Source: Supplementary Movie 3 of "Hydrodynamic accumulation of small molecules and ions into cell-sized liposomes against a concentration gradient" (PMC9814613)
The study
The authors hold cell-sized lipid vesicles (liposomes) in a microfluidic device, expose them to solutions of small fluorescent molecules delivered by syringe pumps, and test whether flow and contact with surfaces affect what enters the liposomes.

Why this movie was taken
It is a control, with no cells, for experiments in which the flow is changed during an exposure. Green fluorescent microbeads (1.00 µm calibration grade) diluted in Milli-Q water are run through a device so that their motion reports the flow. Partway through, the pipe is freed to the atmosphere. Single panel; the flow rate is printed at top right (40 uL/h in the first frame, 0 uL/h in the last). The large circular structures are the nests made to trap liposomes; the device also has a size-sorting module of microposts, probably the small posts at left. Camera exposure is 300 ms per frame, so a bead that moves during an exposure is drawn as a streak. No clock is printed and the frame interval is not stated. Scale bar 200 µm.

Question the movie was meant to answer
How does the flow field in the device, seen through the beads, respond when the pipe is freed to the atmosphere, and how quickly?

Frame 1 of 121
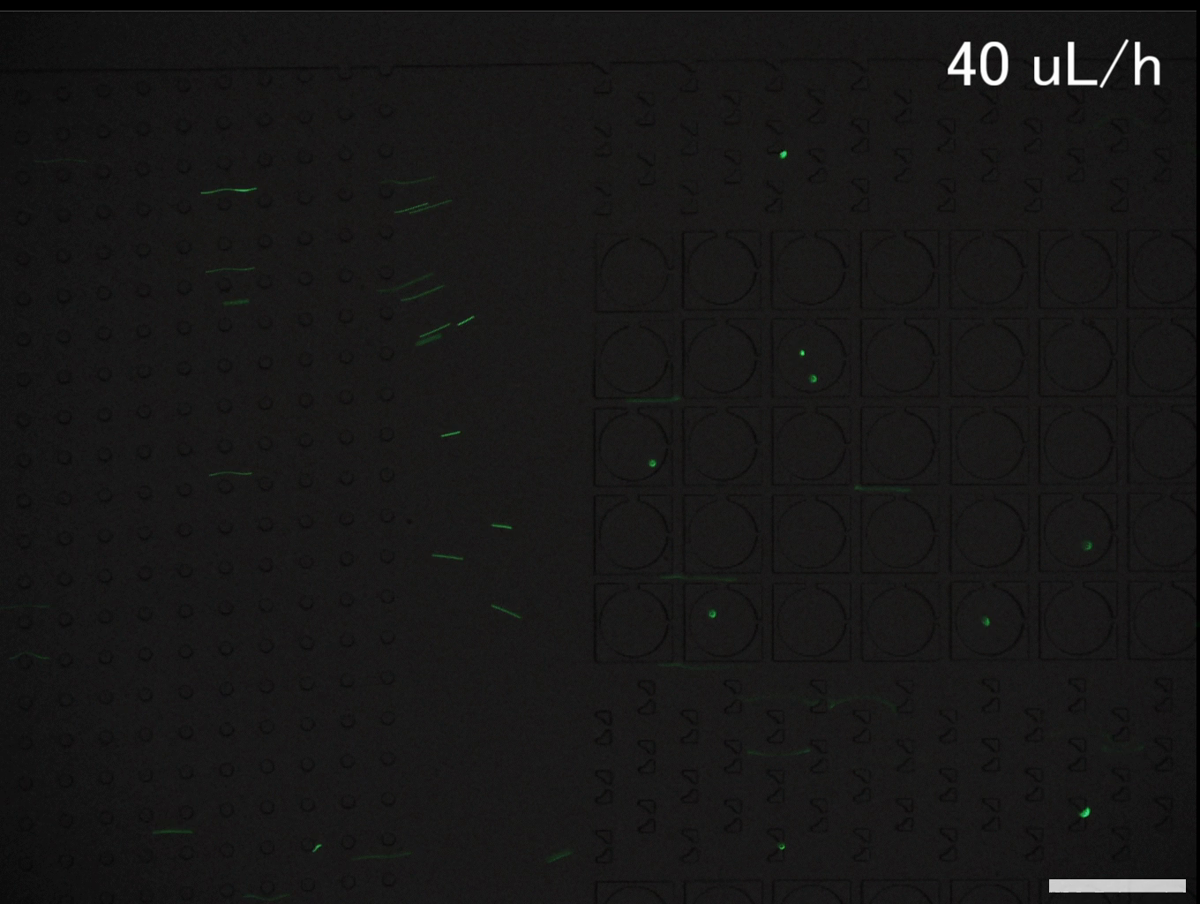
No cells are present here: the living-system stand-in is an empty liposome trap, with water driven by a syringe pump past sorting microposts, across an open gap and into a block of circular nests flanked by small angular posts. The 1 µm beads follow the water, so each streak records one bead's path during a 300 ms exposure. At this scale viscosity dominates and the water itself has almost no momentum. If flow outlasts the release of the pipe, the likely cause is pressure stored in compliant tubing, device walls or trapped air. That matters because liposomes can only be tested in "still" solution if flow really stops.

At 40 µL/h the flow is running and laminar. Bead paths bend gently around the posts, then fan out in the gap, as expected if the nest block resists flow and diverts water around it. Streaks span roughly 30–50 µm in the gap (about 100–170 µm/s) and 80–120 µm in the lanes between nest rows (about 270–400 µm/s). The beads inside nests appear as dots, so they are either sheltered in near-stagnant water or stuck; one frame cannot separate these. Streaks also carry no direction, though flow from posts to nests is probable.

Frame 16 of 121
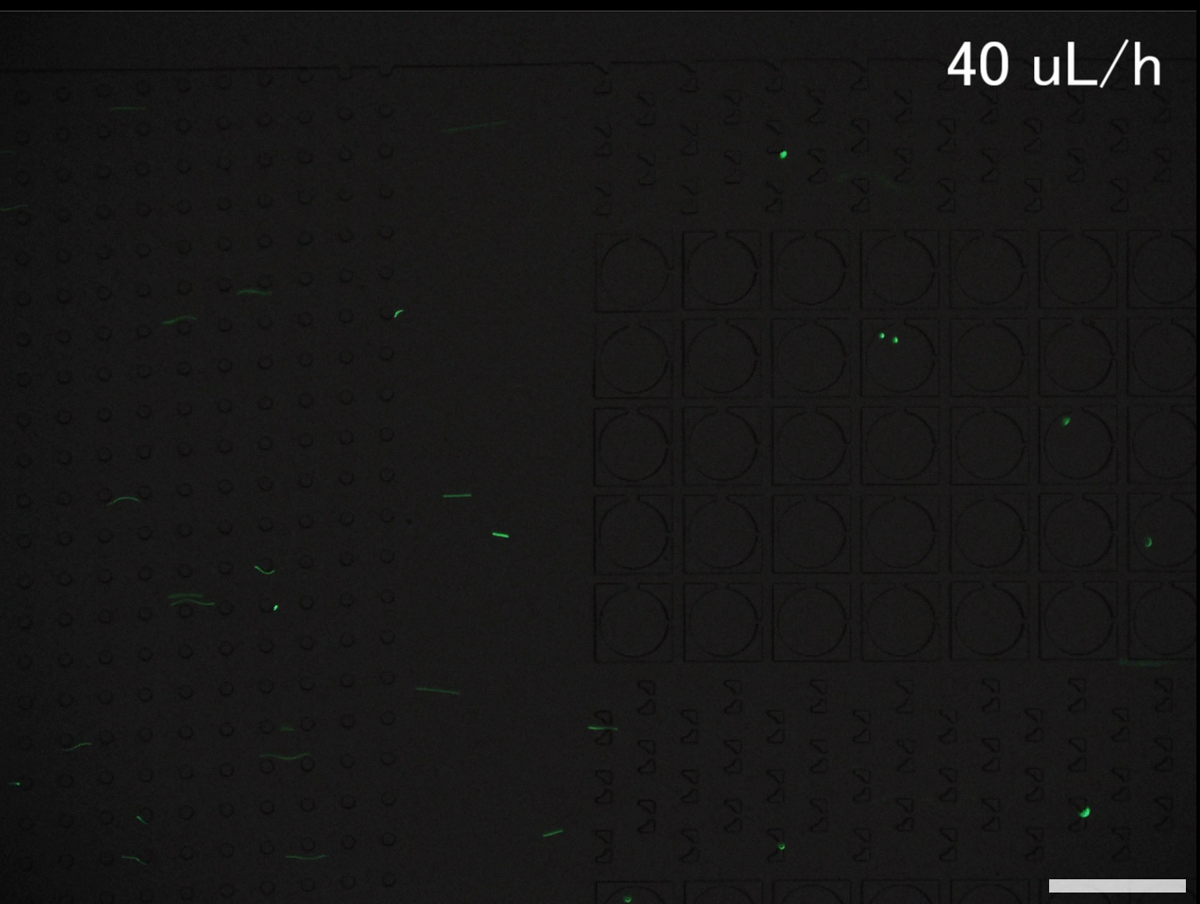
The syringe pump is still driving steady flow, and the nests are being slowly perfused. I would correct the earlier stagnant-or-stuck choice: most beads inside nests are drifting downstream. One bead in the bottom row of this nest block crossed its nest to the far wall, covering roughly 80 µm in about ten frames and moving faster near the side slit. Others bend out of a lane into a nest's upper mouth. Water therefore probably enters at the mouth and leaks out through the narrow slit, whose high resistance leaves most flow in the lanes. This drift also settles the direction, from posts to nests.

Three bright spots among the angular posts have not moved, so those beads are probably adhered and cannot report flow. In the gap, streaks still span about 25–65 µm, and their scatter fits beads at different depths in a laminar profile. For liposomes, this arrangement should give gentle but continuous solution exchange. The release has not visibly begun.

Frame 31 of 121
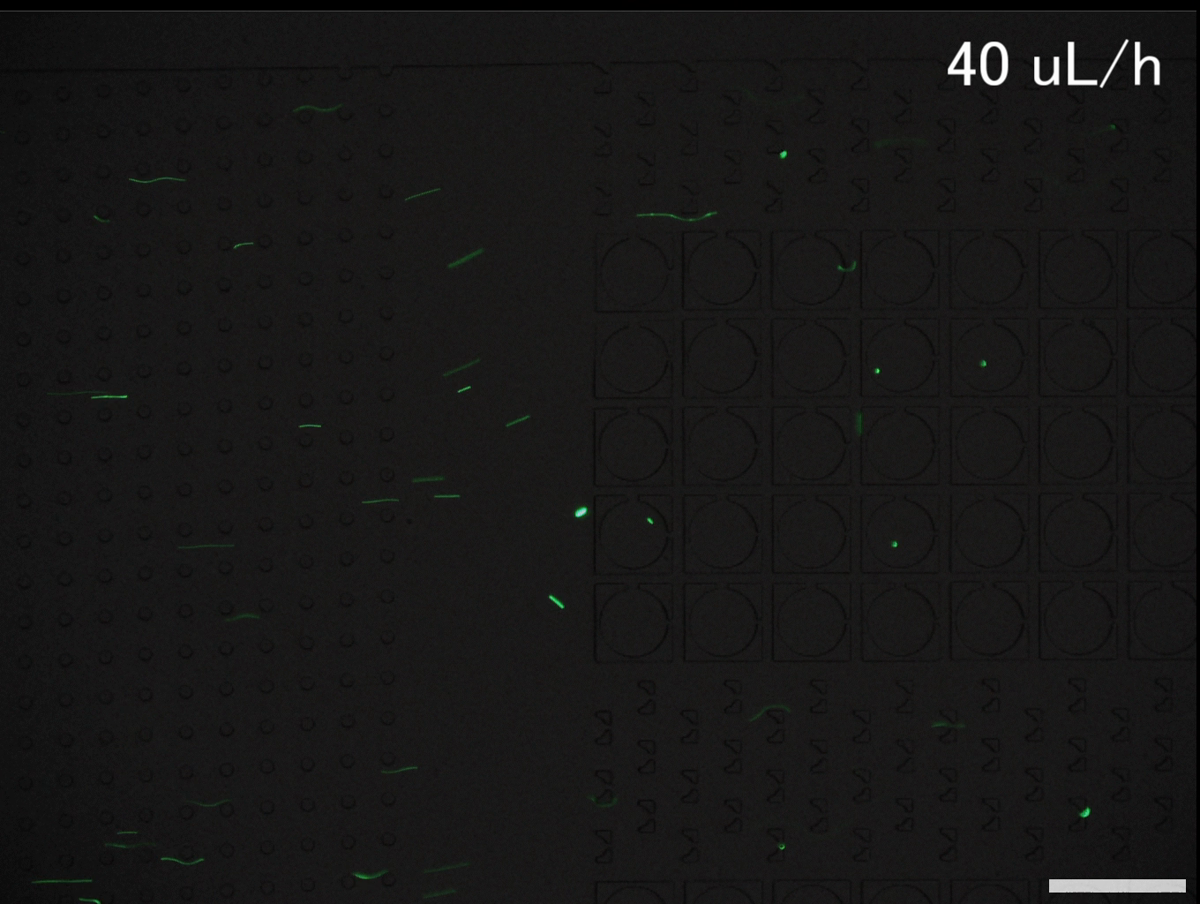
The pump is still driving steady flow, and the nests turn out to be perfused partly in series. A bead in the first bottom-row nest drifted to its side slit, shot up the narrow passage and reappeared in the next nest downstream. Another, in the second row, left a slowly moving companion, streaked through its slit and probably entered the next nest too. The companion moved only about 50 µm in fifteen frames, so water inside one nest is sharply sheared: fast toward the slit, slow elsewhere. For liposomes, exposure would probably depend on position within a nest, and solution passes from nest to nest.

Outside, one very bright particle, perhaps a bead cluster, slowed as it neared the nest block, its streak shrinking from about 55 to about 20 µm, as expected near a stagnation point where flow divides. Freely moving beads advance about 3.3 streak lengths on most steps and 2.3 on roughly every fourth, so with a 300 ms exposure the frames fall about 1.0 or 0.7 s apart, 0.9 s on average. Gap streaks otherwise keep their earlier range, so no release response is visible.

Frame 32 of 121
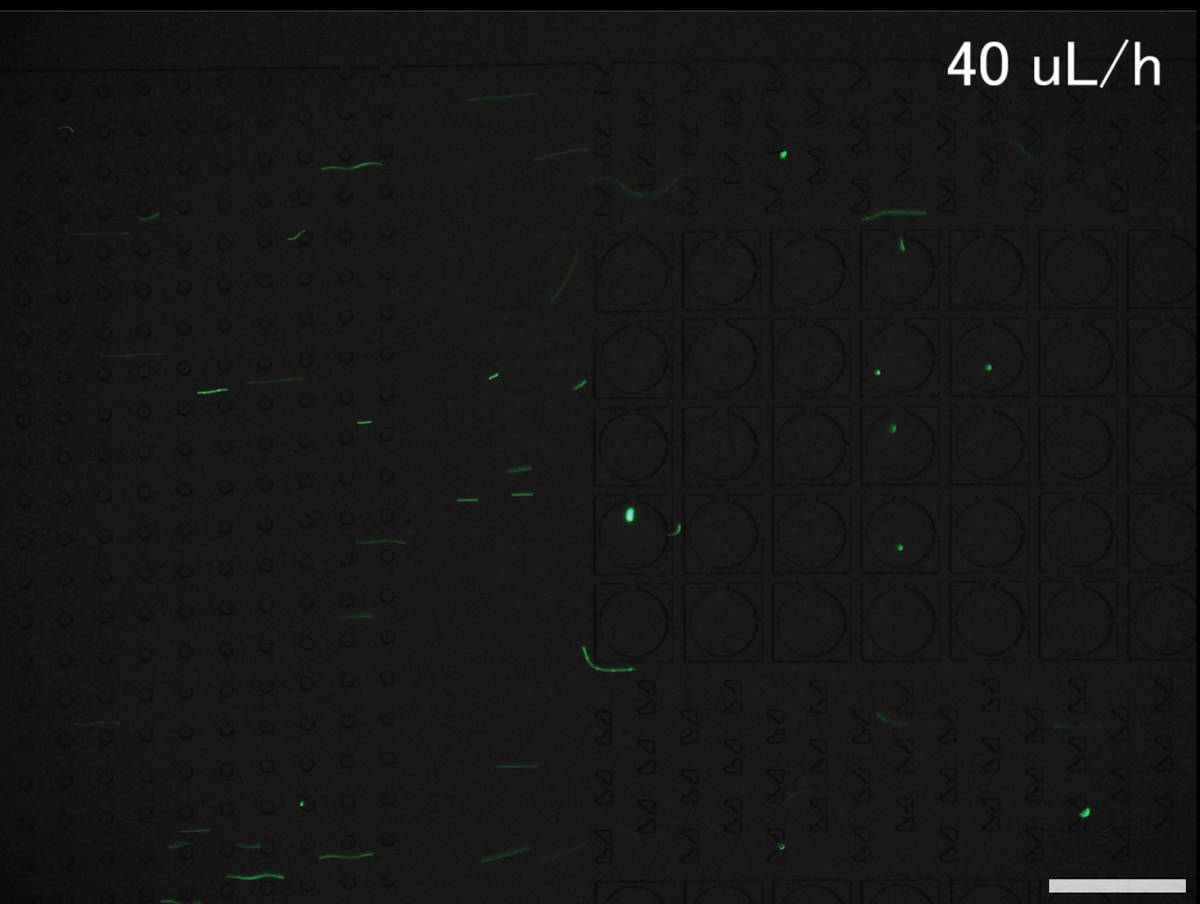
The trap works here as an in-through-the-mouth, out-through-the-slit circuit. The very bright particle did not stay at the stagnation zone: within one frame it was just inside the mouth of a front nest in the fourth row, heading inward. Over the same step, a bead already in that nest left through its side slit, drawn as a hooked streak. Two beads caught last frame in the slit passages of the first and third rows now lie just inside the mouths of the next nests, direct support for perfusion in series. Liposomes would probably be carried in the same way and held if too large for the slit, a size test these small beads cannot make.

Water that misses the nests accelerates into the lanes: one bead rounded the bottom front nest, its streak lengthening from about 25 to 110 µm. Deep inside nests, three beads moved only about 2–11 µm. The pump still drives the flow, and no release response is visible.

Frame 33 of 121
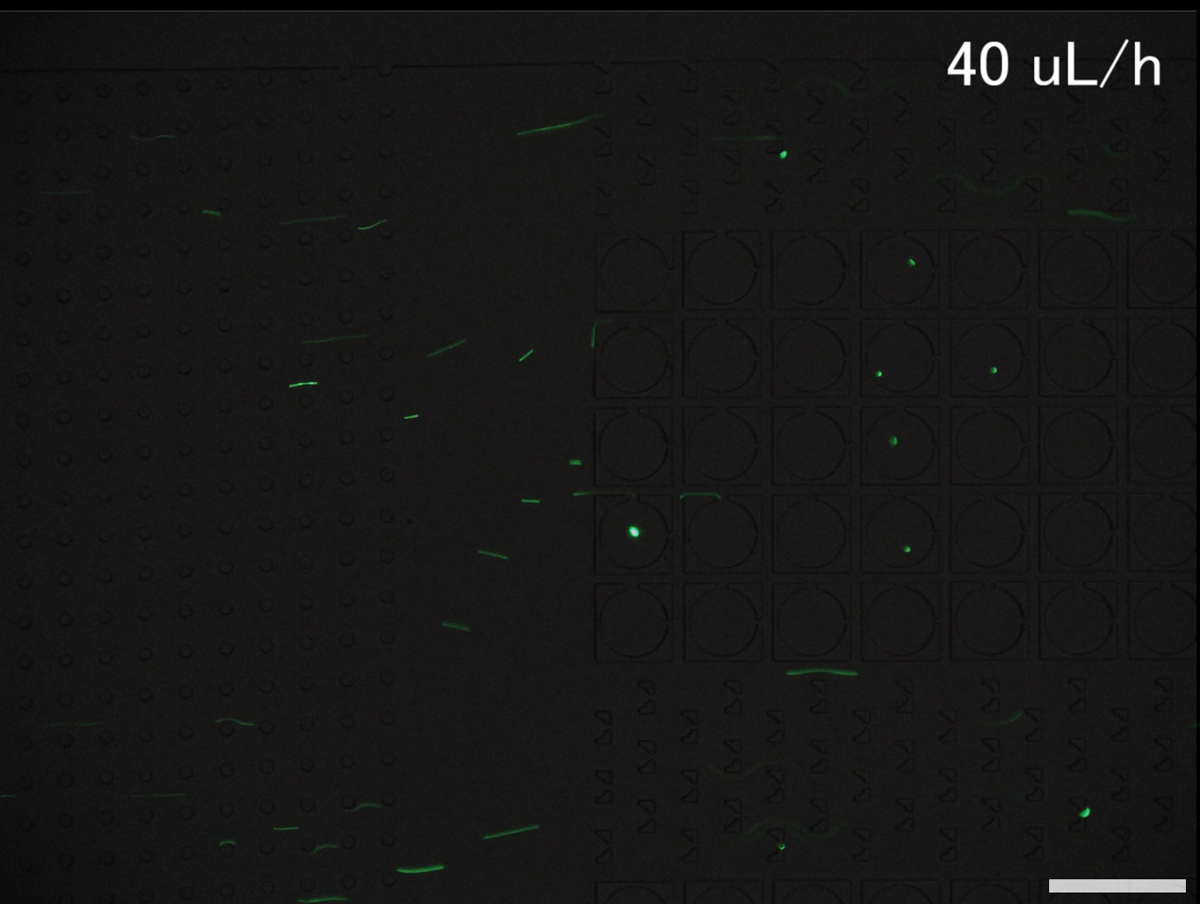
The pump still drives steady flow, and this step closes the trap's circuit. The bead that left the fourth-row front nest through its slit now runs along the lane wall of the next nest, its streak ending at that nest's mouth, so the connecting path carries water from one nest toward the next. Meanwhile the very bright particle moved only about 25 µm deeper, its streak shrinking almost to a dot: the passage widens from mouth to chamber, so water must slow. Liposomes would probably settle into the same gentle zone.

Two gap beads aimed at the nest block show the flow dividing. One, nearing the wall of a third-row nest, shortened its streak from about 30 to 14 µm; the other reached a lane and accelerated, drawing about 90 µm. Several free beads advanced about 3.4 streak lengths, so this was one of the longer steps of about 1.0 s. No release response is visible.

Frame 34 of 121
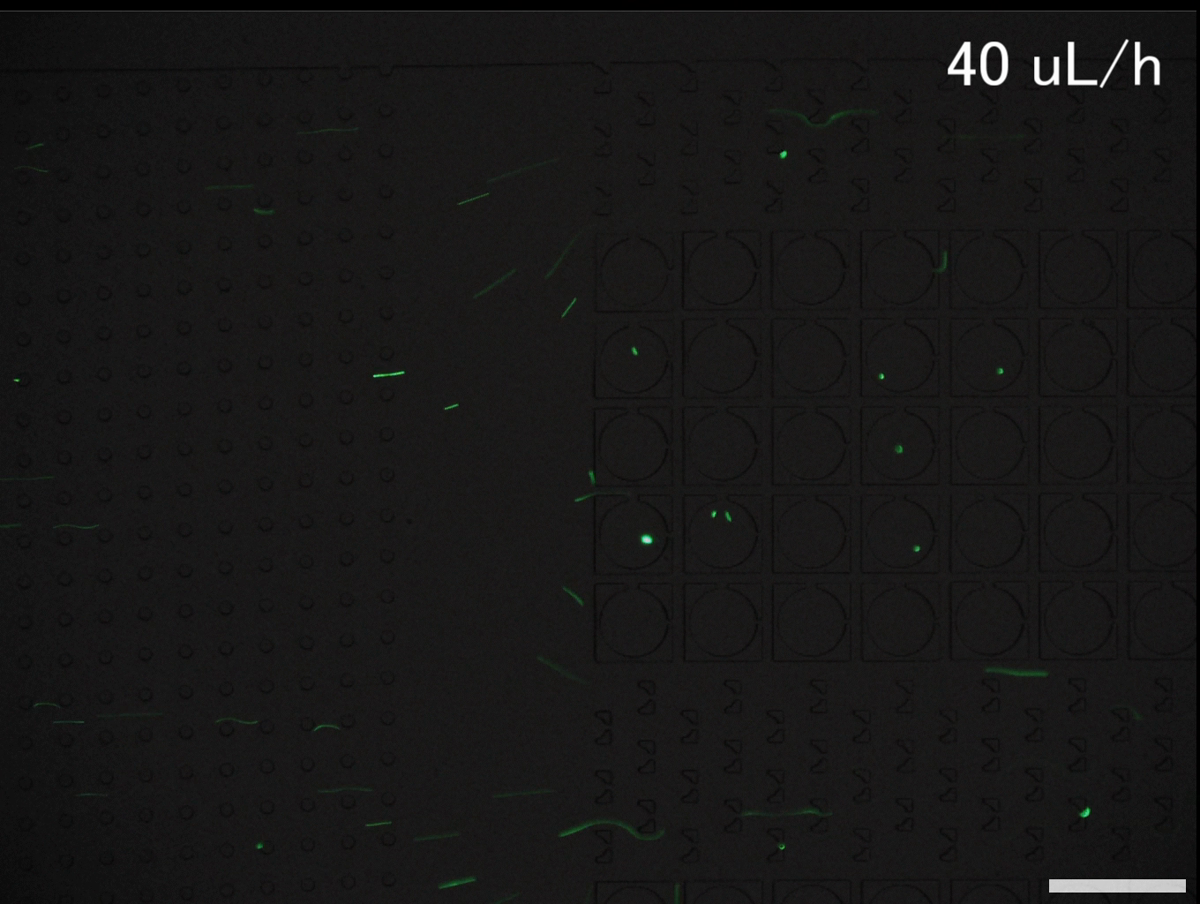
The pump still drives steady flow, and nests fill from their mouths while emptying through their slits. The bead that was climbing the front wall of the second row's first nest is now inside that nest as a short streak, so water diverted by the wall turns into the lane and enters the mouth. In the first row, a bead left its nest through the slit as a hooked streak. Two beads have entered the fourth row's second nest. One is probably the bead that left the first nest; the other may have come along the lane past that nest's mouth, suggesting mixed feeding: partly in series, partly straight from the lane.

The very bright particle moved about 20 µm toward its slit, still slowly. Ahead of the block, paths split up and down, and one bead slid along the third-row nest's front wall. Well-tracked free beads each advanced about 3.4 streak lengths, again a step of about 1.0 s. Their streaks barely changed length, so there is no release response yet.

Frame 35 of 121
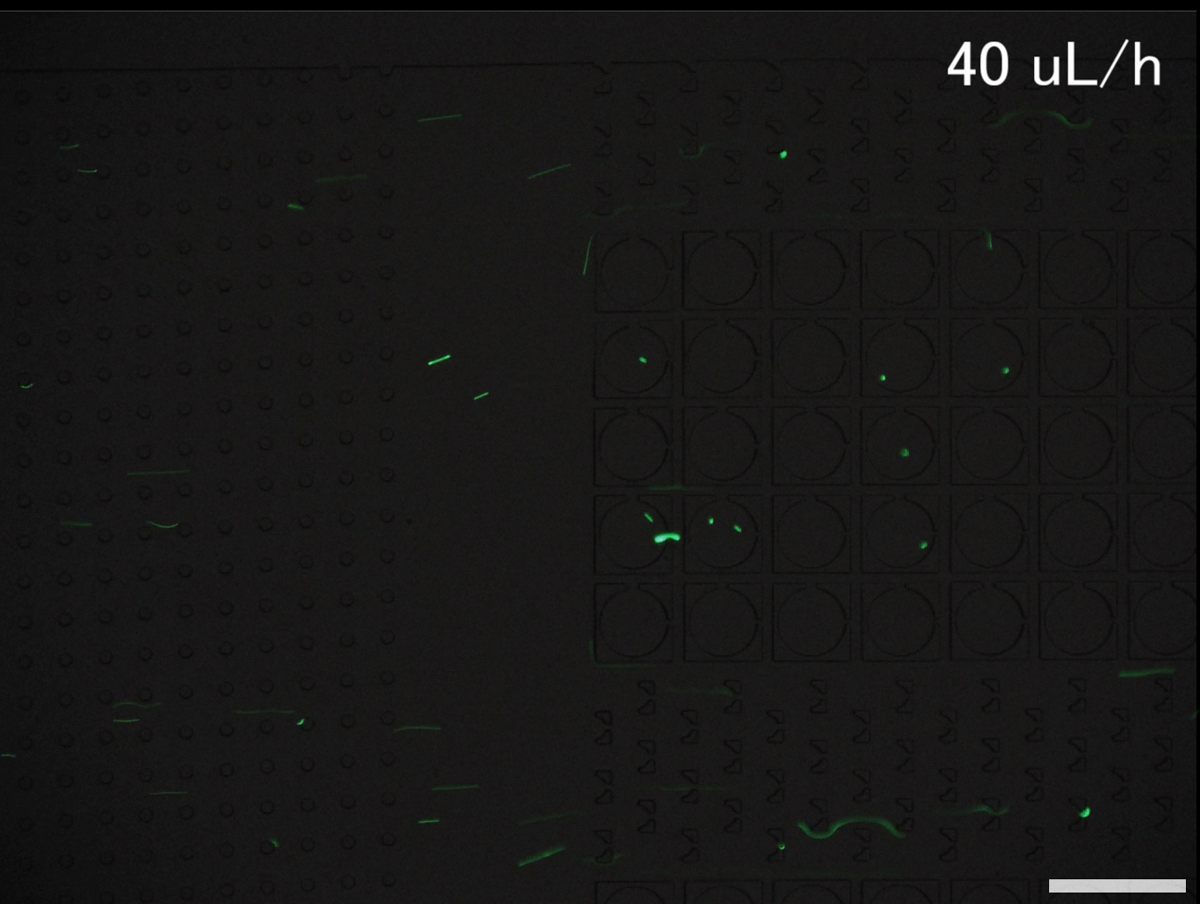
The pump still drives the flow, and the fourth-row front nest is exchanging its contents. The very bright particle, almost still one frame ago, now draws a streak of roughly 35 µm through the side slit: water speeds up as it converges there. If the particle is a cluster, it still fits through, so brightness alone says little about trapping; a liposome would be held only if larger than the slit. Behind it, a new bead has entered by the mouth. In the next nest, two beads that lay side by side have parted, one moving about 25 µm toward the exit and the other about 10 µm, confirming the internal shear.

The first-row bead caught leaving its slit is now in the next nest's mouth, another serial transfer. Well-tracked beads advanced only about 2.3 streak lengths because this was one of the recurring shorter steps, about 0.7 s, not because the water slowed. Streaks keep their overall range, so no release response is visible.

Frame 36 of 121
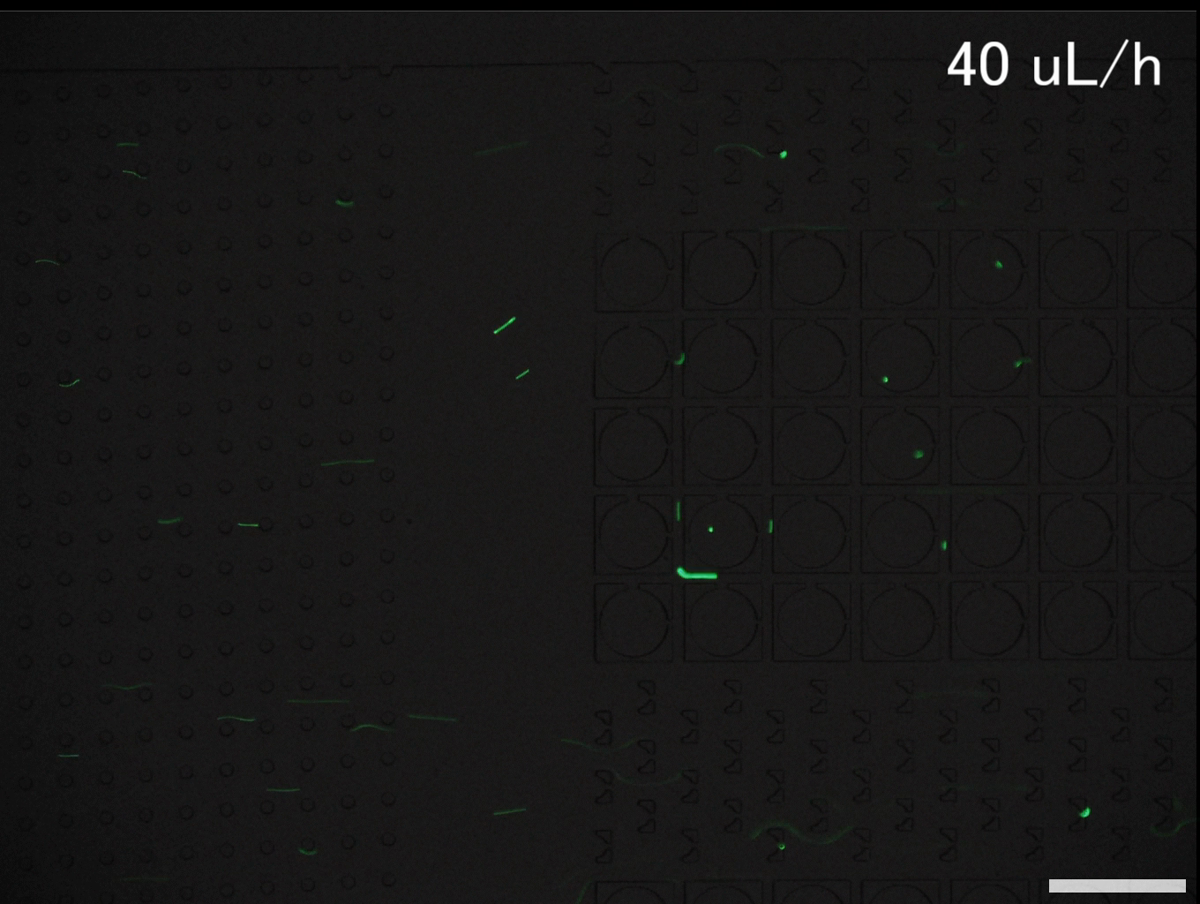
The nest outlet proves to be a junction: water leaving the slit divides, some climbing toward the next nest in the same row and some descending into the lane that feeds the row below. The very bright particle, caught in the fourth-row slit last frame, turned down and now runs along that lower lane, its streak about 60 µm against 35 µm. The bead behind it, which approached from higher in the nest, has probably become the streak in the upper half of the same passage. In laminar flow a bead keeps its streamline, so its side of approach probably decides its branch. This corrects my picture of a simple series circuit: outflow also rejoins the lanes, so a liposome's supply is mixed.

One of the fourth-row second nest's paired beads has left through its slit, while its companion moved only about 12 µm. Free beads advanced about 3.3 streak lengths, back to a longer step of about 1.0 s. Their streaks held their length and steepened around the block; no release response is visible.

